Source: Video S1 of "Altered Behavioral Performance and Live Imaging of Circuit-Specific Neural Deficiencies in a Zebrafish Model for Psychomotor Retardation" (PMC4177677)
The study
The authors made zebrafish lacking MCT8, a thyroid hormone transporter mutated in a human psychomotor retardation syndrome (AHDS), and compared gene expression, behaviour, and single axons and synapses in live mutants and wild-type siblings.

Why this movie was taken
It is part of the time-lapse imaging of axon arbors of single Rohon-Beard (RB) sensory neurons, whose cell bodies lie in the dorsal spinal cord. Live, anaesthetised 2-day-old embryos in agarose were filmed by confocal microscopy at about 28 °C. DNA constructs injected at the one-cell stage (huc:GAL4 and uas:tRFP according to the caption) label scattered neurons; the signal is shown in white. The related figure legend describes memYFP for the RB arbors, so the exact fluorophore is unsure. The genotype in this movie is not stated (mutant or wild-type sibling). Single panel, 10 frames, 15 min apart, 135 min in total; up to 40 optical sections of 2 µm per time point. No scale given. Added arrows: green, filopodium counted as new; red, filopodium counted as lost.

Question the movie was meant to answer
Do filopodia on the axon branches appear or disappear over time, how often, and where?

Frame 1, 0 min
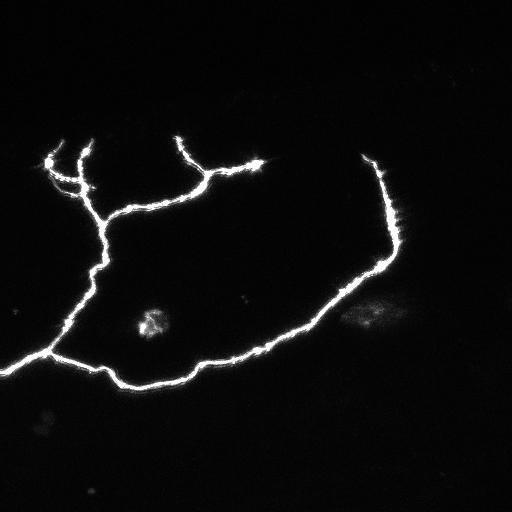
This Rohon-Beard neuron is caught with part of its axon arbor still being built. Rohon-Beard cells are the embryo's early touch neurons: their central axons run in the spinal cord, while peripheral axons leave it and branch beneath and within the epidermis as free sensory endings. What we see is probably part of the peripheral arbor, since the branches spread widely and the soma is out of view.

A parent axon divides into two main branches. One divides again into several short terminals, two of them ending in swellings with fine extensions that look like small growth cones. The other runs far without dividing, then bears a row of short spikes along one side of its distal stretch, probably filopodia. Thicker shafts are generally held by microtubules, whereas filopodia are actin-based probes that extend and retract within minutes; a few are stabilised and become branches. Near one terminal cluster, two thin processes seem to enclose a small loop, though a projection cannot show whether they touch.

MCT8 carries thyroid hormone into cells, so its loss could alter this trial-and-error growth. The following frames test filopodial gain and loss; with genotype unstated, this arbor alone cannot reveal the mutation's effect. One time point shows where probes exist, not their turnover.

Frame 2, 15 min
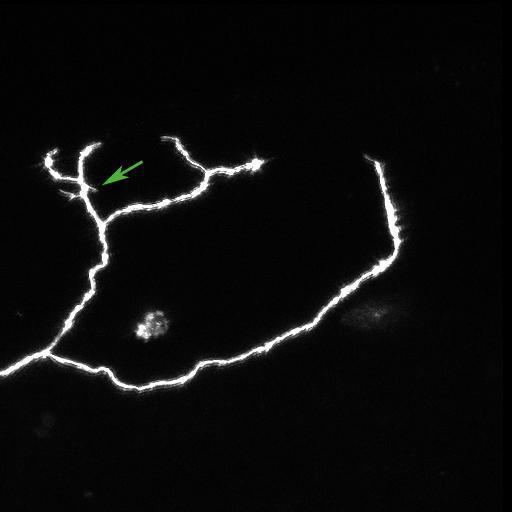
The arbor is remodelling at its tips and beside a terminal branch point while its shafts hold. Microtubules probably support the trunk, though in zebrafish sensory axons these keep polymerising rather than lying static (PMC5397401); labile actin probably drives the fine processes. The filopodium counted as new stands on the shaft just below the left terminal cluster's branch point, so the neuron probes from shaft membrane as well as from its endings. A short stub already stood there at 0 min and the process is only a little longer now, so this is a small protrusion lengthening rather than one arising from bare membrane.

Just across the shaft, the thin process that seemed to close the loop now ends freely in a short fork, having lost nearly half its length. In wild-type fish, peripheral touch axons retract or turn away on meeting another axon, even a sister branch (PMC9596160), so contact with the neighbouring terminal may have triggered this withdrawal, although touch cannot be confirmed in a projection. Nearby, the swollen tip shortens its fine extension, and two other terminals bend their ends sideways, one sending out a thin new tip. Gain and loss thus occur close together within 15 min, which suggests local control of probing rather than growth of the whole arbor.

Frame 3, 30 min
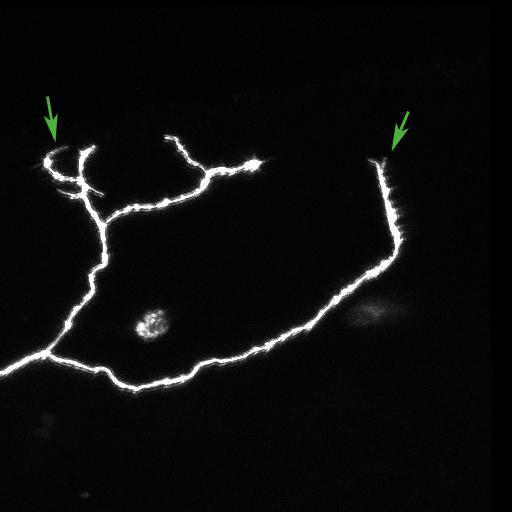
The neuron is now probing from more than one ending, and gain outweighs loss in this interval. At the far end of the long branch, a second fine process joins the one already there, which shortens, splitting the tip into a small fork. This could be the first step of a new branch, but in other neurons most such forks resolve when one arm retracts. A short spike also appears on the shaft below the fork, though the authors do not count it.

In the left cluster, the swollen terminal sends a thin, curved process toward its neighbour. The same terminal bore an extension of similar length at 0 min and had drawn it back to a short hook by 15 min, so this counted gain is regrowth at an active tip, probably by renewed actin assembly, rather than a wholly new probe. The filopodium counted at 15 min has survived and nearly doubled its length, which makes it a candidate for stabilisation, though whether microtubules have entered it cannot be seen. Across the shaft, the forked process has lost its short side twig and become one slender process. The shafts and main branch points hold, so remodelling remains concentrated at or near endings.

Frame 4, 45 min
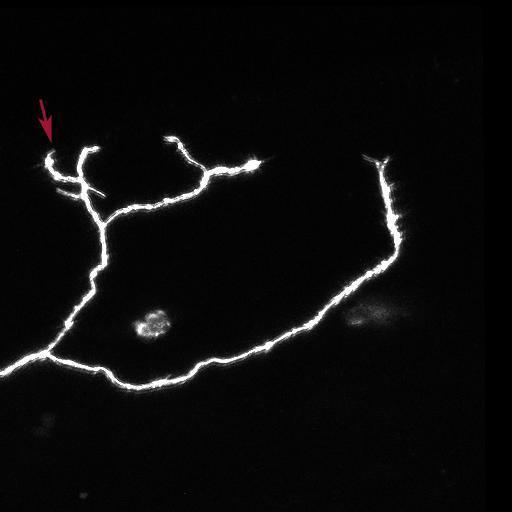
The neuron now withdraws one probe while keeping another of the same age. On the swollen terminal of the left cluster, the curved process counted as new at 30 min has shrunk to a short stub, so its visible life at near-full length was probably under 30 min. Such a quick reversal suggests actin being disassembled and drawn back before microtubules could stabilise the process. The terminal itself remains, so the neuron has lost a probe, not a branch.

At the end of the long branch, by contrast, the fork survives and both arms are clearer, the older one reaching farther out. Persistence for 15 min makes it a better candidate for a branch point, but does not establish one. The older arm looks doubled, either from a second fine filopodium or from movement during the stack. The filopodium counted at 15 min also persists, and the shafts hold. Neighbouring endings thus meet different fates, consistent with stabilisation being decided locally.

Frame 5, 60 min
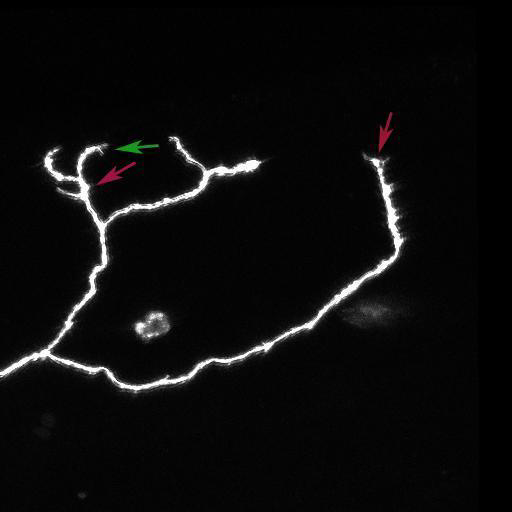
The balance tips toward withdrawal in this interval, with two counted losses against one gain. The neuron has retracted the slender filopodium first counted at 15 min, leaving almost nothing but a slight bulge on the shaft. It was visible from 15 through 45 min, so lasting half an hour and lengthening did not make it a branch, and the stabilisation suggested earlier failed. Microtubules probably never held it firmly.

At the end of the long branch the second loss is marked at the fork, but it is incomplete: the older arm keeps its length and looks thicker at its base, and the newer arm, although dimmer, remains as a stub of nearly the same length. The tip therefore still has two sites from which it could probe.

Meanwhile, the neighbouring terminal in the left cluster splits its bent tip into two fine prongs, the counted gain. The swollen terminal also lengthens its remaining stub slightly, so the site of the 45 min loss can still probe. Shafts and main branch points hold, and gain and loss again sit close together, consistent with local control of actin at each ending.

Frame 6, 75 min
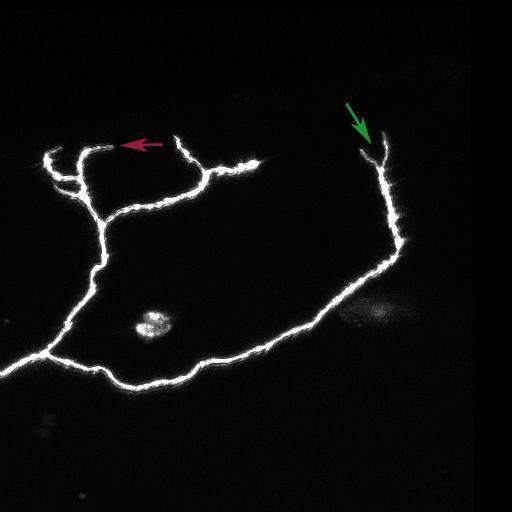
The neuron probes again where a loss had just been counted. At the end of the long branch, the counted gain marks a clear fork: the newer arm grows from its dim stub to about three times its length and now exceeds the older arm, which also lengthens by about a third. The tip probably keeps its actin-assembly machinery active, so an arm that has begun to fail can be rebuilt at or near the same place, although regrowth and a fresh filopodium look alike at 15 min sampling.

In the left cluster, the bent terminal loses one of its two prongs, so that split lasted under 30 min. The surviving prong is now a smooth, slightly longer process, as expected if one arm takes over the tip's growth. The swollen terminal's fine extension also lengthens a little, and the slender process across the shaft begins to grow back toward it. One gain and one loss leave the count level, while shafts and main branch points hold, so turnover here has not yet added a lasting branch.

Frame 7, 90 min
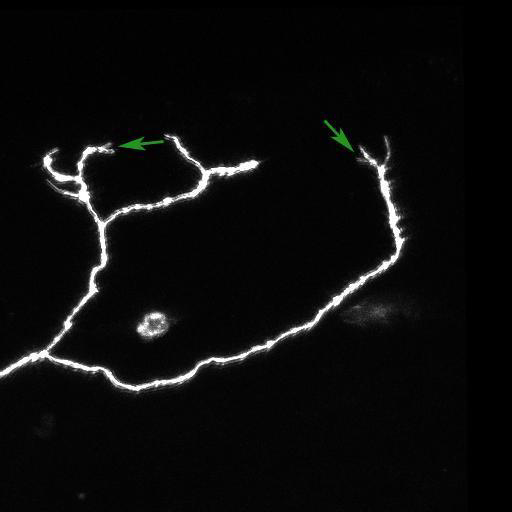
The neuron gains two probes and loses none by the authors' count, both on endings that have already been turning over. At the end of the long branch, the fork survives and its shorter arm has thickened and sprouted a faint side twig. A filopodium that bears its own filopodium probably has more cytoplasm, and perhaps microtubules, entering it, so this arm is now the better candidate for a branch. The longer arm persists but looks thinner and slightly shorter.

In the left cluster, the bent terminal splits into two short prongs again, so the takeover by one prong that I suggested at 75 min did not last. Gain, loss and regain within 30 min suggest that the actin-assembly machinery stays active at this tip while individual probes come and go. The slender process across the shaft lengthens by about a quarter and comes close beside the swollen terminal's branch, nearly restoring the loop seen at 0 min, so an earlier withdrawal did not stop it exploring the same path. On the neighbouring side branch, the finer terminal turns its tip toward this cluster. Shafts and main branch points still hold.

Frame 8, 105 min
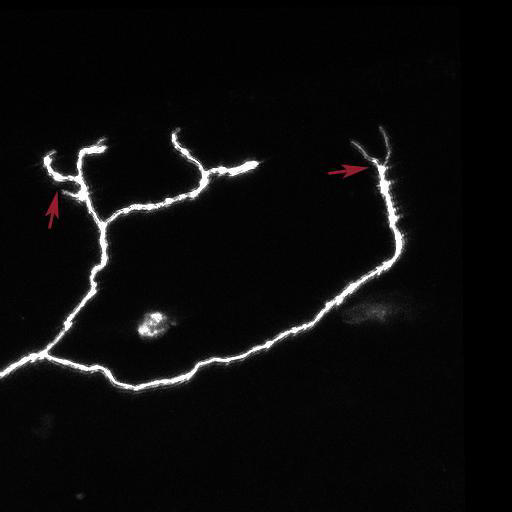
The neuron takes back probes in this interval, with two counted losses and no counted gain. In the left cluster, the slender process across the shaft shortens to roughly half its length, so this counted loss is a partial retraction that leaves a stub. It had been present in some form since the start and pulled back in the same way at 15 min, each time after lying close beside the swollen terminal's branch. Repulsion between sister branches, known for these axons (PMC9596160), could explain that repeat, though contact is not resolved; actin disassembly and rearward flow probably do the pulling.

At the end of the long branch, the side twig counted at 90 min is gone, but both arms of the fork survive and extend together. The shorter arm is now longer and thin again, so its thickening at 90 min was weak evidence of a branch in the making; persistence of the clear fork since 75 min is better evidence.

The bent terminal keeps both prongs, but one is now thick and blunt and the other fine, as if cytoplasm were filling one. On the neighbouring side branch, the finer terminal swings its tip away from the cluster. Shafts and main branch points hold.

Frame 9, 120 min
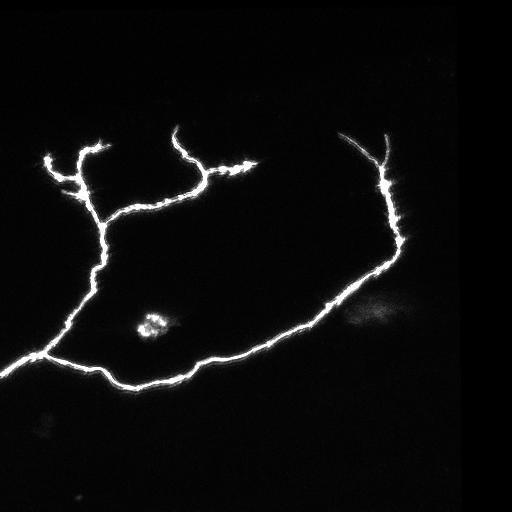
The neuron now reshapes its existing probes without the authors counting any gain or loss, so a zero count does not mean the tips are at rest. At the end of the long branch, the arm that had been shorter extends and straightens to become the longer one, while its partner shortens, and their combined length changes little. Each arm may set its own balance of actin assembly and rearward flow, or the two may compete for material; competition was not evident in the interval before, when both extended. The fork has been clear since 75 min, but both arms remain thin, so neither is clearly a consolidated branch.

In the left cluster, the swollen terminal draws in its fine hooked tip. The bent terminal's blunt prong now tapers to a fine point and its partner is only a short spike, so the cytoplasmic filling I suggested at 105 min did not progress. The stub left by the counted loss persists without clear regrowth. On the side branch, the growth-cone-like swelling is narrower and its leading edge slightly drawn back, so that ending is also losing protrusive area. Shafts and main branch points hold.

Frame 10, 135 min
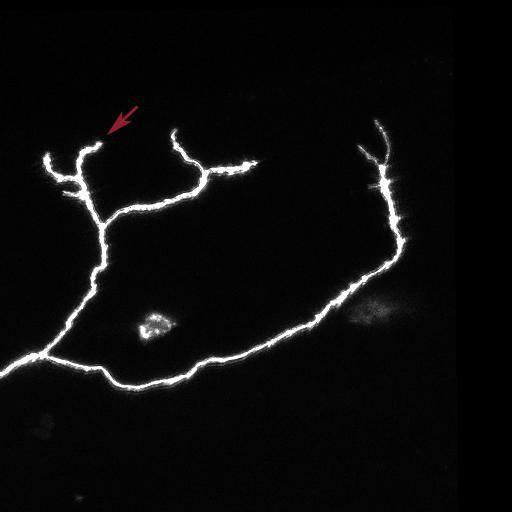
The neuron withdraws another probe: in the left cluster, the bent terminal loses its split tip, the one counted loss, and now ends in a single blunt stump. That split had persisted from 90 through 120 min, so again a probe lasted at least half an hour without becoming a branch, probably because its actin was never backed by microtubules.

At the end of the long branch, the fork reverses its balance: the arm that had become longer shrinks to little more than half, while its partner extends by a similar amount. Two opposite swings with nearly constant combined length fit arms sharing a limited supply, but both grew together at 105 min, so independent fluctuation remains possible. Just below, the shaft puts out a short, thin spike that the authors do not count, a sign that shaft membrane can still probe.

Over 135 min, counted gains and losses balance and lie at or near endings and the last branch point of the left cluster, while shafts and main branch points hold. The fork has stayed clear for an hour but remains thin, so no new branch is clearly consolidated. With genotype unstated, this turnover cannot be attributed to MCT8 loss.

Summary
This Rohon-Beard neuron holds a stable axon framework while repeatedly testing the tissue at and near its endings. Shafts and main branch points persist from 0 to 135 min, probably supported by microtubules; fine processes come and go, probably through actin assembly and withdrawal. The left terminal cluster opens its apparent loop by 15 min, and a process counted as new then is gone by 60 min. A process counted as new at 30 min, in fact regrowth of one present at 0, shrinks by 45 min. The bent terminal splits at 60 min, loses one prong at 75, splits again at 90 and ends as a blunt stump at 135. A long-lived slender process shortens at 15 min, regrows by 90 and is partly withdrawn again at 105. The long branch forks at 30 min, dims in one arm at 60 without losing it, and shows a clear fork from 75 to the end. Its arms extend together at 105, then change length in opposite directions twice; both stay thin. Surviving half an hour therefore did not guarantee becoming a branch.

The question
Filopodia both appear and disappear. The authors' arrows mark seven gains and seven losses in 135 min, about three of each per hour. Gains are marked at 15, 30, 60, 75 and 90 min, and losses at 45, 60, 75, 105 and 135. Matching arrows by place, six of the seven gained filopodia are later marked lost, within 15 to 45 min; only the fork gain of 75 min is not. All lie in the left cluster (four gains, five losses) or at the far end of the long branch (three gains, two losses), at endings or on the shaft close by. Location is clear for this arbor but frequency only partly. About a quarter of shaft filopodia on wild-type zebrafish peripheral sensory axons collapse within 3 min (PMC5397401), so 15 min sampling probably misses many; several counts are partial extensions or retractions. Some shaft spikes go uncounted, and two sites on the long branch's distal stretch carry one in nearly every frame, so not every small protrusion turns over. One arbor of unstated genotype says nothing about the effect of MCT8.

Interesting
First, the slender process twice lay close beside the swollen terminal's branch, at 0 and 90 min, and was about half as long one frame later. Wild-type peripheral axons retract or turn on meeting a sister branch (PMC9596160), so contact repulsion is plausible. The repeat is clear, contact is not; faster imaging at higher resolution would test it.

Second, endings finish differently: the left cluster becomes simpler and the growth-cone-like swelling on its side branch narrows, whereas the long branch's tip reaches farther than at 0 min. Skin cues or shared material could favour one ending; the cause is a guess, which labelling skin cells and neighbouring axons, or ablating one ending, would test.

Third, all counted gains occur by 90 min, followed by three losses and none gained. This could be chance, maturation, or stress from light or anaesthesia. I have low confidence in a real trend; longer movies at lower light dose would test it.

Fourth, a round labelled cell between the branches stays in place while its internal bright pattern changes, with two bright patches evident from 60 min onward and a small protrusion from 90 min to the end. It may be a skin cell, a phagocyte or a dying cell. Its identity is unknown; skin, macrophage and cell-death markers would distinguish these.

